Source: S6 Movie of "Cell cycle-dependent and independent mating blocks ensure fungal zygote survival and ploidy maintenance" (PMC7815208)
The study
The authors use long-term imaging and flow cytometry in the fission yeast Schizosaccharomyces pombe to ask what the meiotic signalling proteins Mei3 and Mei2 do in zygotes and in diploid cells. In the established pathway, Mei3 inhibits the kinase Pat1, which otherwise inhibits the RNA-binding protein Mei2.

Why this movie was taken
It follows diploids propagated as diploids, not zygotes fresh from cell fusion. All carry the H1Δ17 mutation, which prevents mating-type switching. Cells were washed into nitrogen-free medium and filmed in a microfluidic device by wide-field microscopy. Rows, top to bottom: otherwise wild type, mei3Δ/mei3Δ, mei2Δ/mei2Δ, and mei3Δ mei2Δ double mutant. Columns: DIC; sfGFP (green) from the M-cell-specific promoter pmam1; mCherry (magenta) from the P-cell-specific promoter pmap3. Both promoters are pheromone-responsive. Yellow arrowheads are the authors' marks. The printed clock runs 00:00 to 24:00 h:min over 145 frames, about 10 min apart if evenly spaced. Scale bar 5 µm.

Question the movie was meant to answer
After nitrogen removal, how do diploids of each genotype behave, and how does this relate in time to activity of the two reporters?

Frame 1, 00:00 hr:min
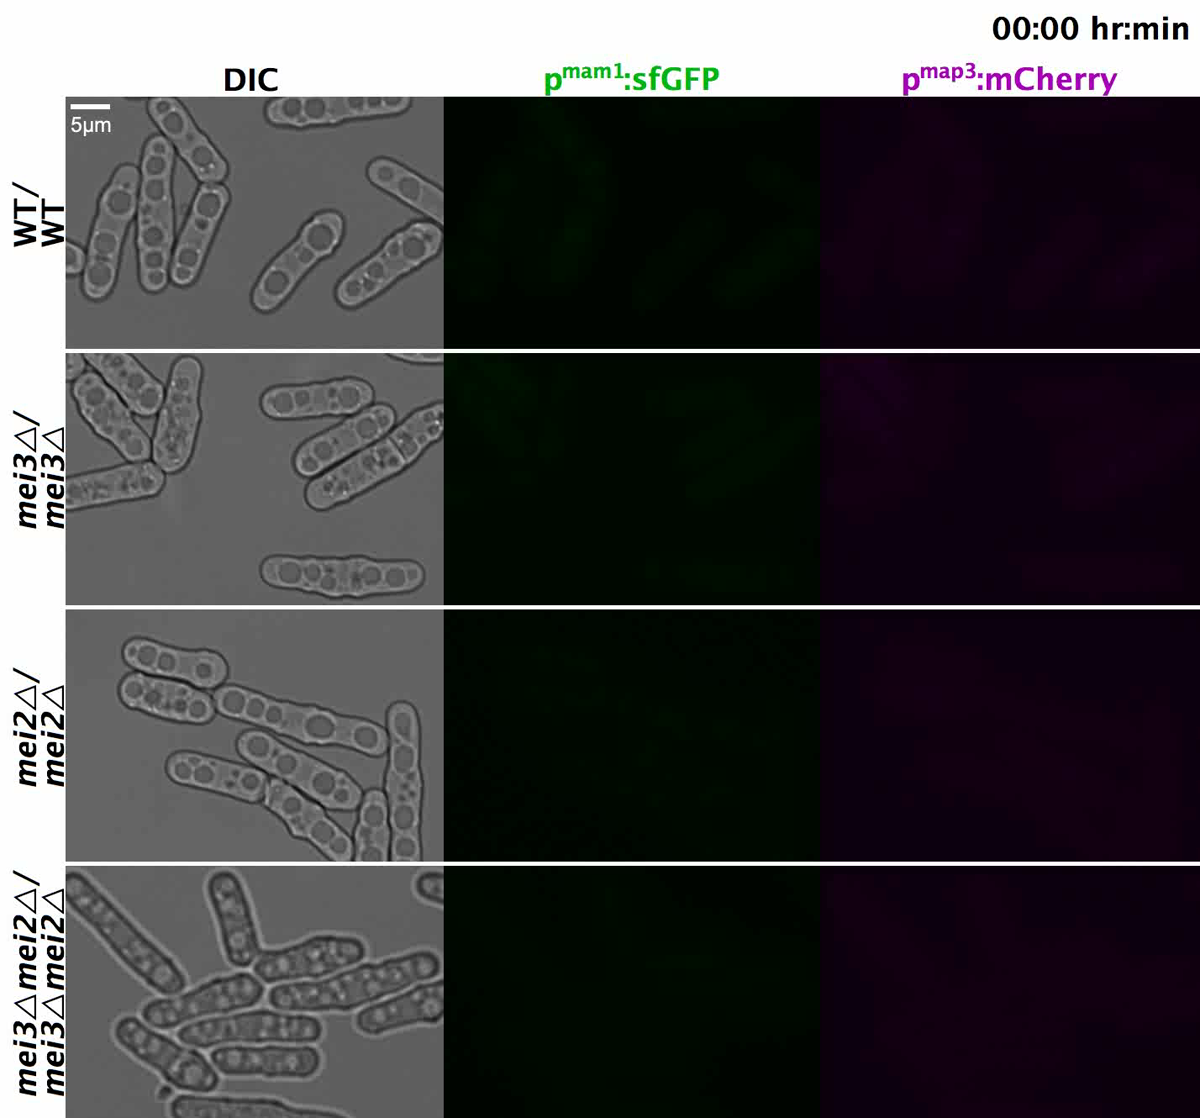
These are fission yeast diploids, rod-shaped cells that grow at their tips and divide by a medial septum. Each presumably carries both P and M mating-type information, fixed by H1Δ17, so one cell could fire both reporters. In established work, nitrogen loss lowers TORC1 activity and activates the transcription factor Ste11, which switches on the pheromone and receptor genes. Pheromone signalling then acts with the P and M regulators to induce mei3. Mei3 inhibits Pat1, freeing Mei2 to drive meiosis and the formation of four spores. mam1 encodes the M-factor exporter and map3 the M-factor receptor, so the sfGFP and mCherry report M-type and P-type transcription in the same cell. The deletions ask what a starved diploid does when Mei3, Mei2 or both are missing: whether it arrests, sporulates or behaves like a mating haploid.

At the start, all four genotypes are still in a vegetative form: straight rods with rounded ends, no mating projections, fused pairs or spores. Both reporters sit near background, with only a faint haze that could be autofluorescence or basal expression, so neither mating-type programme is strongly engaged. The large round bodies within many cells are probably vacuoles, which commonly enlarge by fusion when nutrients are withdrawn. They look different in the double mutant, but focus there also differs, so I would not call that a phenotype.

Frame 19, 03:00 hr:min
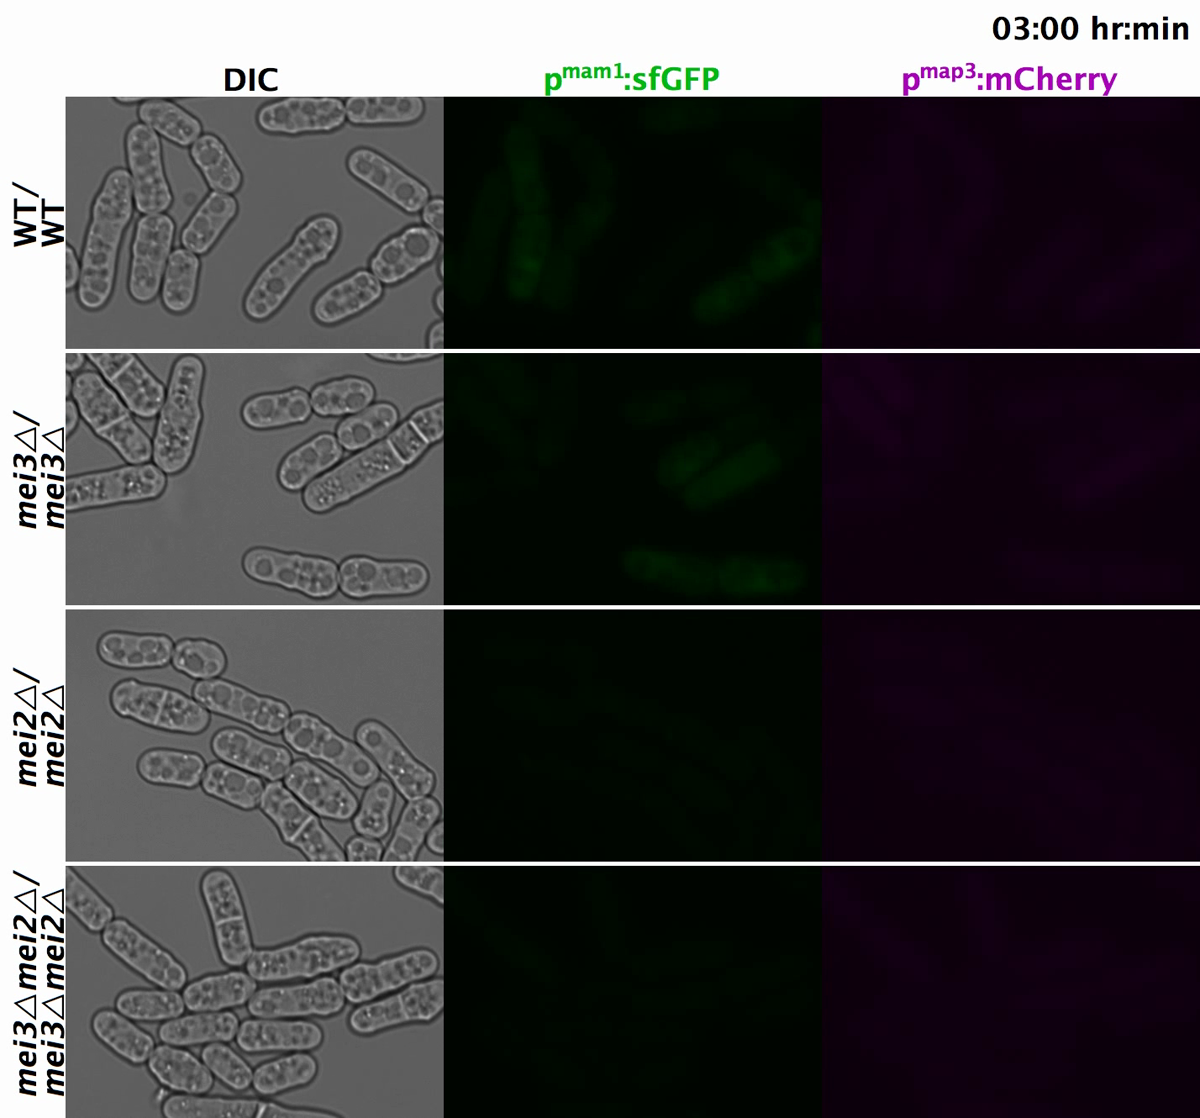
Nitrogen-starved diploids of all four genotypes are finishing vegetative divisions without growing back to their starting length, so the daughters end up short. In the clearest wild-type and mei3Δ examples, septa appear by about 01:30 and the daughters separate by about 02:00; some mutants still hold septa at 03:00. In established work, falling TORC1 activity advances mitosis at reduced size and leads to G1 arrest, from which cells differentiate. Neither Mei3 nor Mei2 is needed for this response.

Some wild-type and mei3Δ cells now switch on pmam1: sfGFP rises slowly from about 01:30, then more clearly by 03:00, unevenly between neighbours. This probably reflects early Ste11 activity, and Mei3 is not required. The mei2Δ and double-mutant cells remain near background, perhaps only delayed. mCherry has barely risen anywhere, but its slower maturation prevents ordering the promoters. No projections or spores are visible.

The large vacuoles have mostly given way to smaller ones, so the wash, perhaps through osmotic change, may explain them better than starvation.

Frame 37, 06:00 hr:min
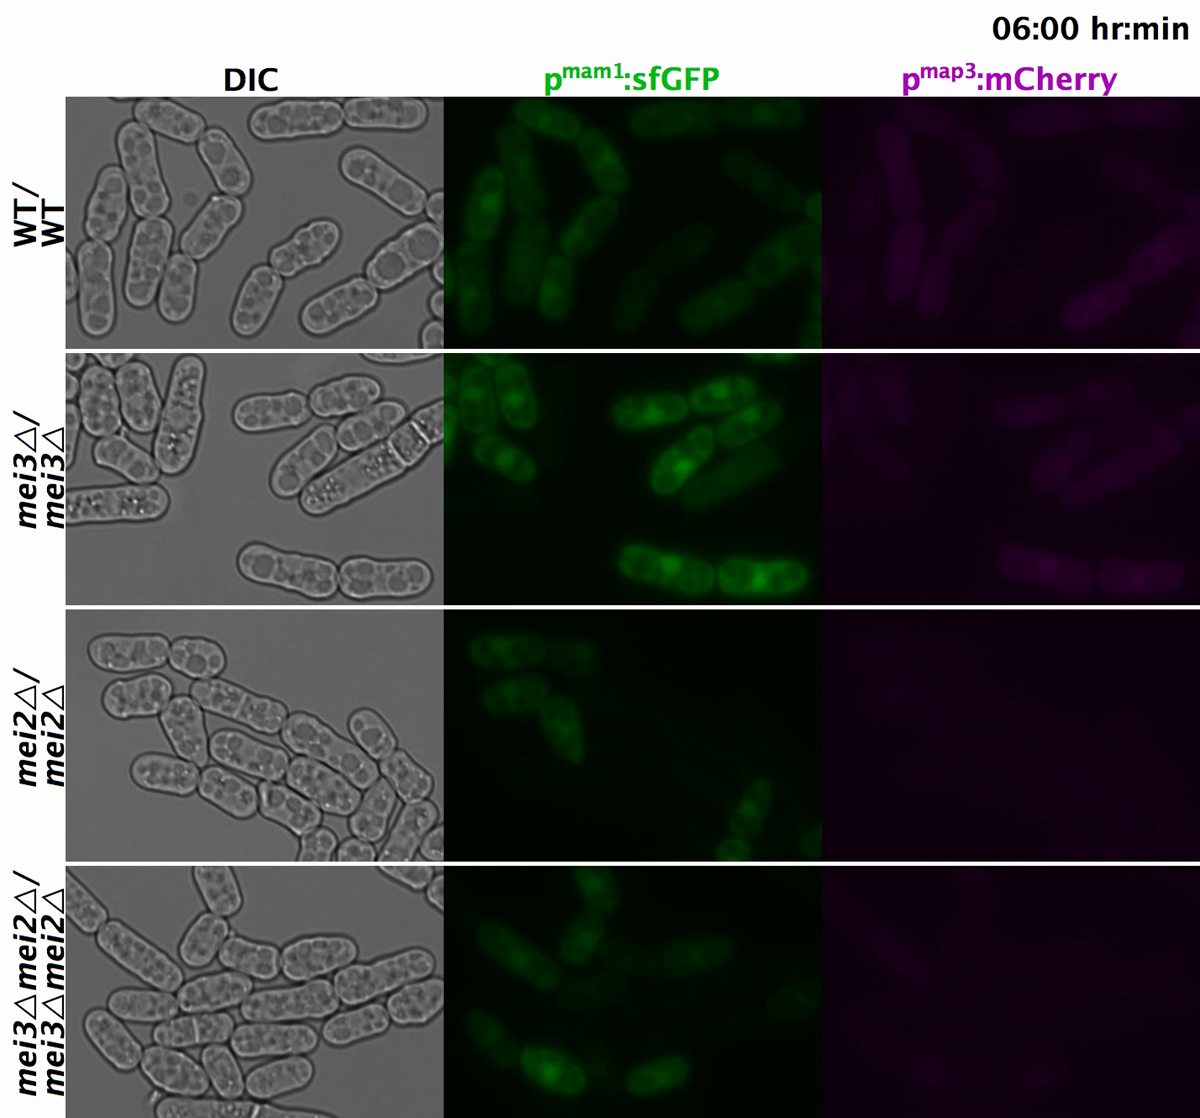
All four genotypes now induce the M-type programme, supporting simple delay in the mei2Δ and double-mutant fields: subsets of those cells turn on pmam1 from about 03:30–04:30. Several responders are daughters of cells that were septated at 03:00, and in wild type the last cell to divide, between 04:00 and 05:00, gives daughters whose sfGFP appears only around 05:40. Both fit the known coupling of Ste11 activity to G1 arrest. Neither Mei3 nor Mei2 is required for induction, though one field per genotype cannot show that the deletions cause the delay.

Wild-type and mei3Δ cells begin to diverge. sfGFP keeps climbing in mei3Δ cells, but in the earliest wild-type responders it levels off or dims after about 04:30 while their mCherry rises. The same cells therefore express both mating-type reporters. Wild-type cells may be curbing pmam1 as meiosis starts, but nothing here shows meiosis yet. mei3Δ mCherry rises weakly; it is still near background in both strains lacking Mei2.

The granular, septated mei3Δ cell glows evenly and brightens only weakly, so it may be unhealthy and autofluorescent. No spores are visible, but two mei2Δ responders are narrowing at one end, perhaps starting polarised growth.

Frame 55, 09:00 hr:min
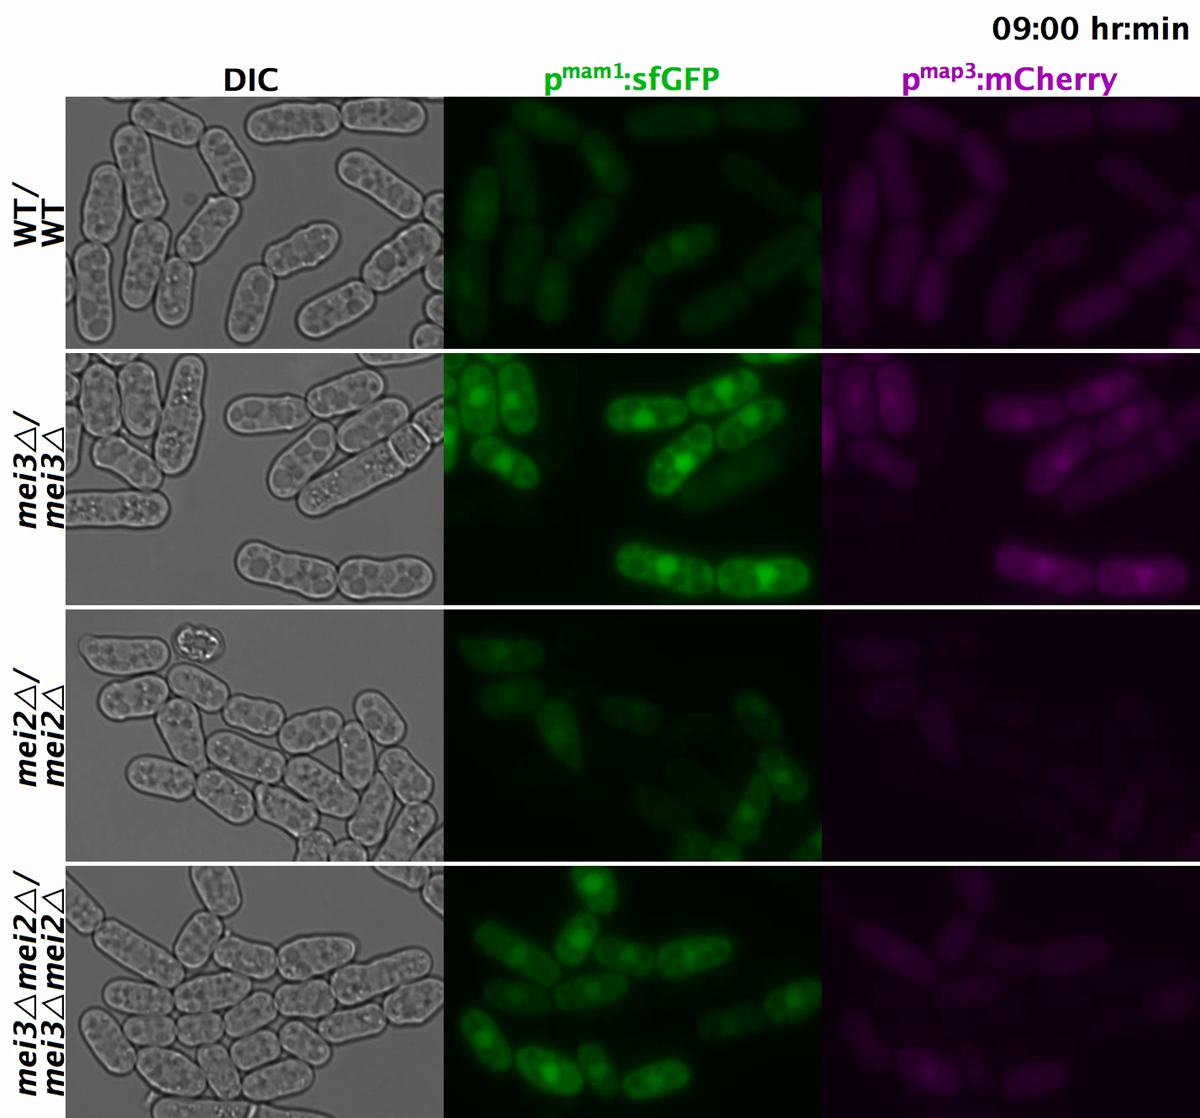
Wild-type diploids are ending a pulse of M-type transcription. In the early responders sfGFP fades while mCherry rises and then levels off. The later-responding pair is still in its pulse: one daughter peaks near 08:00 and dims slightly, while its sister is at its maximum around 09:00. sfGFP is usually stable, so fading probably means pmam1 has shut down and the protein is being degraded, consistent with entry into meiosis, although no spores are visible.

mei3Δ cells do not shut down: sfGFP keeps rising and mCherry climbs past wild type, as if pheromone signalling is sustained. Responding double-mutant cells follow later, with strong sfGFP and weak but rising mCherry. The daughters of that field's latest divisions, around 06:00–07:00, stay dark for both reporters, so completing a division does not by itself switch the programme on.

More mei2Δ cells turn on pmam1, but dimly, and their mCherry is only starting to rise. Two of the first responders extend tapered tips from about 06:30, probably early mating projections. The sfGFP-positive sister of one collapses between 07:30 and 08:00 and loses its signal, so it lysed. In haploids, attempting fusion without a partner can cause lysis; a single death cannot show that here.

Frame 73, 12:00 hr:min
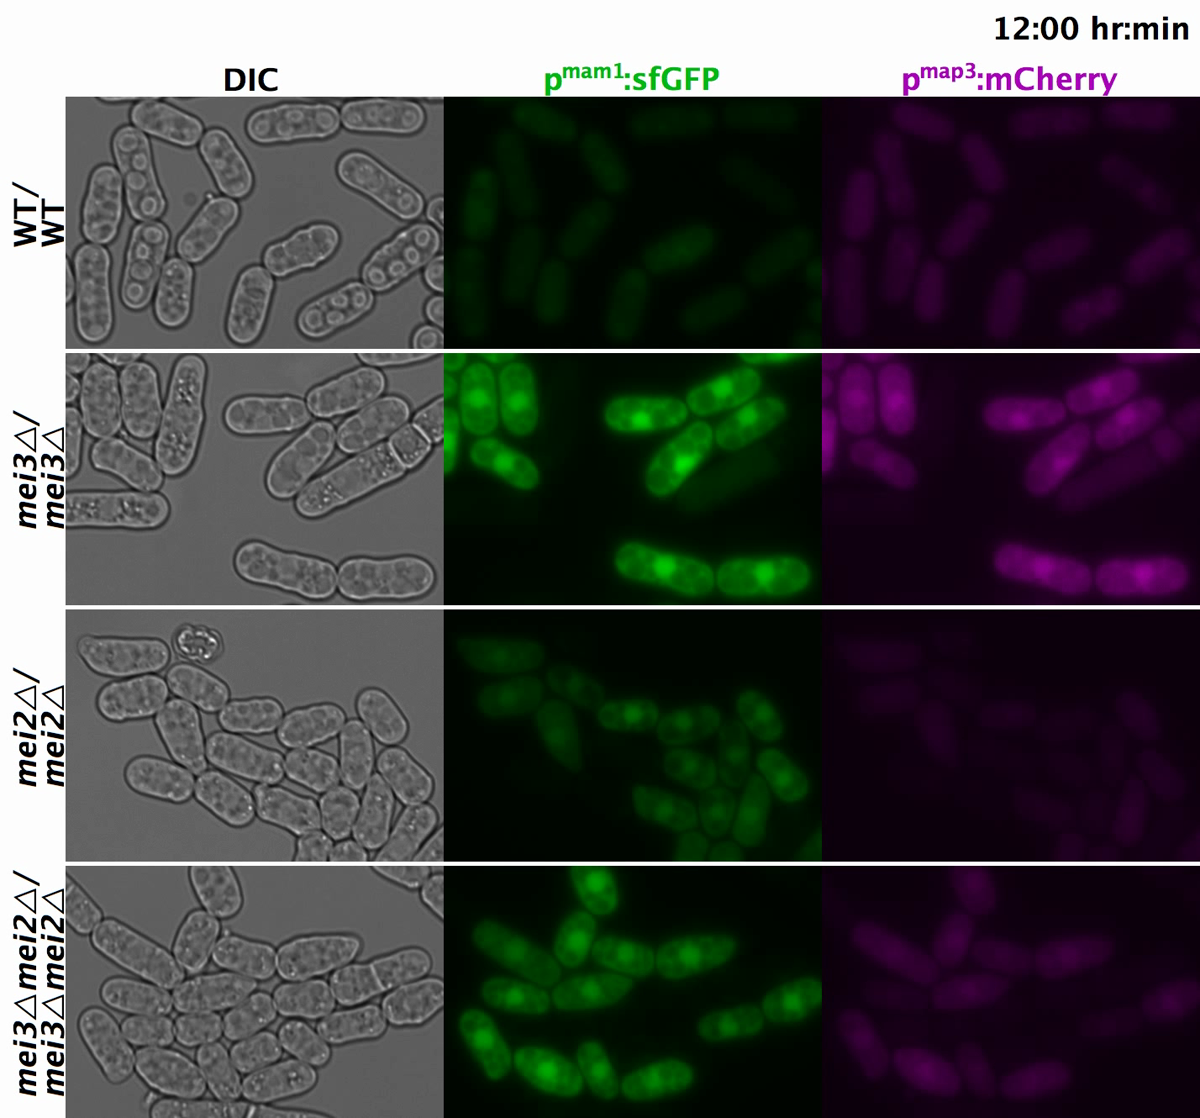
Wild-type diploids have gone through meiosis and are now forming spores inside unfused cells. Rounded bodies outline in the earliest responders from about 10:30, and by 12:00 several cells contain refractile spores, with three or four in focus in the clearest. These are azygotic asci. This supports the earlier reading that the sfGFP fade marked meiotic entry, since the fade began about six hours before the spores appeared; the nuclear divisions themselves are not resolved. The later-responding pair still holds some sfGFP and has no clear spores.

No mutant sporulates. mei3Δ cells keep sfGFP high while mCherry climbs steeply, and the reporters' nuclear enrichment marks one nucleus per cell, so they appear stalled before meiosis with mating-type transcription still on. The responding double-mutant cells follow with weaker mCherry, and one tapers at one end, perhaps a mating projection.

Some starved cells are still cycling. A mei2Δ cell divides and both daughters then turn on pmam1, consistent with induction following the last division. In the double mutant a block of cells still expresses neither reporter, and one of these silent cells builds a septum by 12:00. The two tapered mei2Δ cells have stopped gaining sfGFP, as if their mating programme had stalled.

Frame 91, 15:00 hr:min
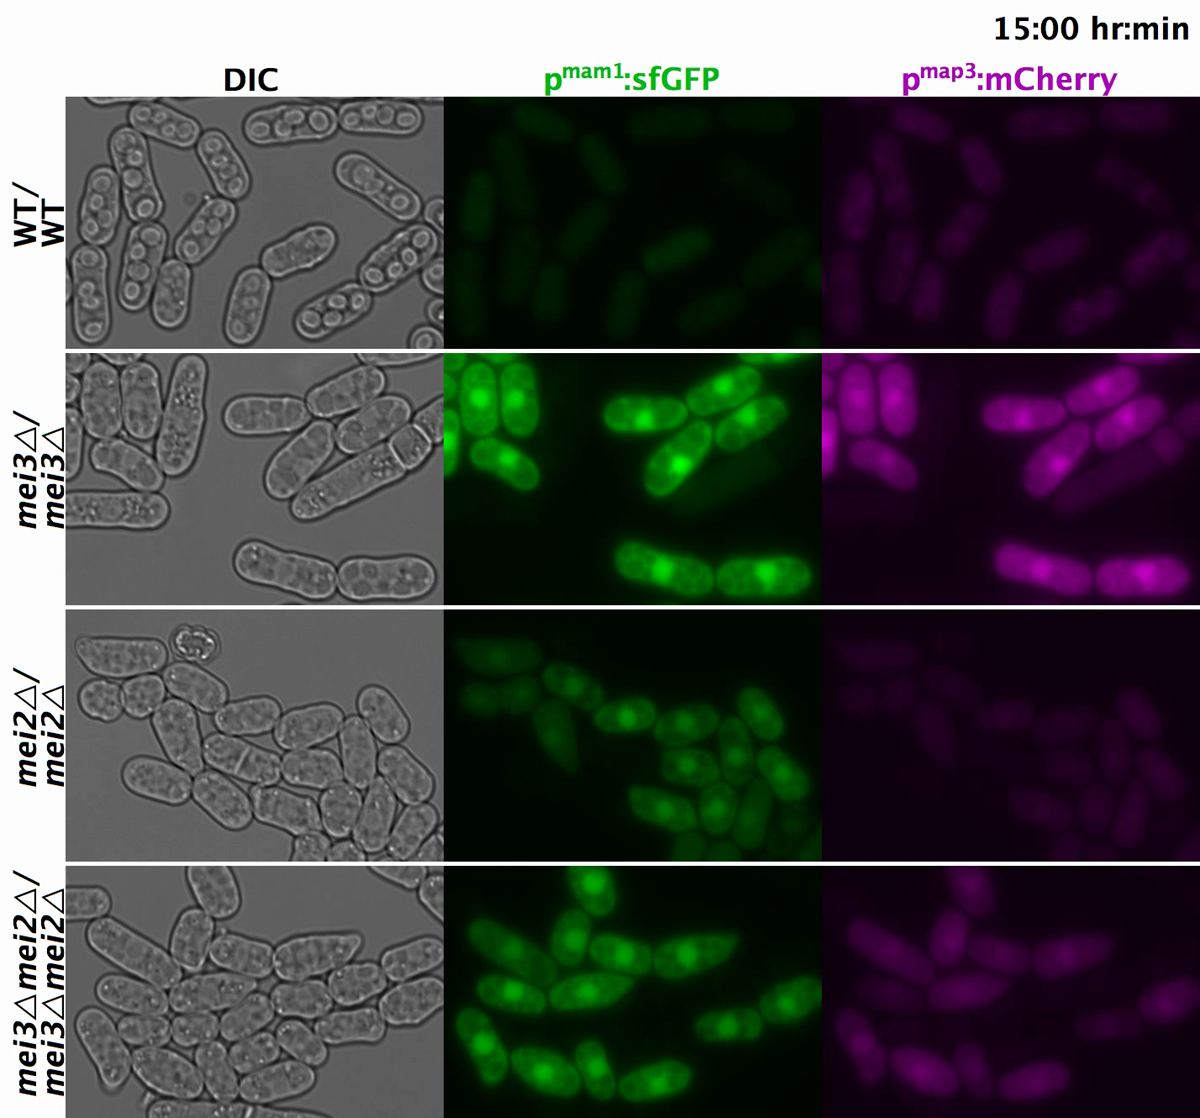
Most wild-type diploids are now finishing sporulation. Rounded, refractile spores fill more cells, including one of the later-responding pair by 15:00; its partner still lacks clear spores. sfGFP has faded further and mCherry is not rising, so late induction seems to delay meiosis rather than prevent it.

mei3Δ cells remain blocked: sfGFP still gains slowly and mCherry keeps climbing, with one bright nucleus per cell and no spores. Responding double-mutant cells also hold sfGFP high, and several now taper more sharply at one end. This strengthens the mating-projection reading, suggesting they are polarising growth as mating haploids do, though none fuses.

mei2Δ cells brighten in sfGFP, and their mCherry is low but now clearly above that of non-responding neighbours. One divides into two short, round daughters. It already held dim sfGFP, which had been nearly flat since about 11:00 and dipped as the septum formed, so a cell that has begun the M programme can still return to division. Another mei2Δ cell, septated at 15:00, had stayed silent until then. The double mutant's septated cell separates by about 13:00, and both daughters stay silent too; these cells leave the cycle or pause in it without entering the mating programme.

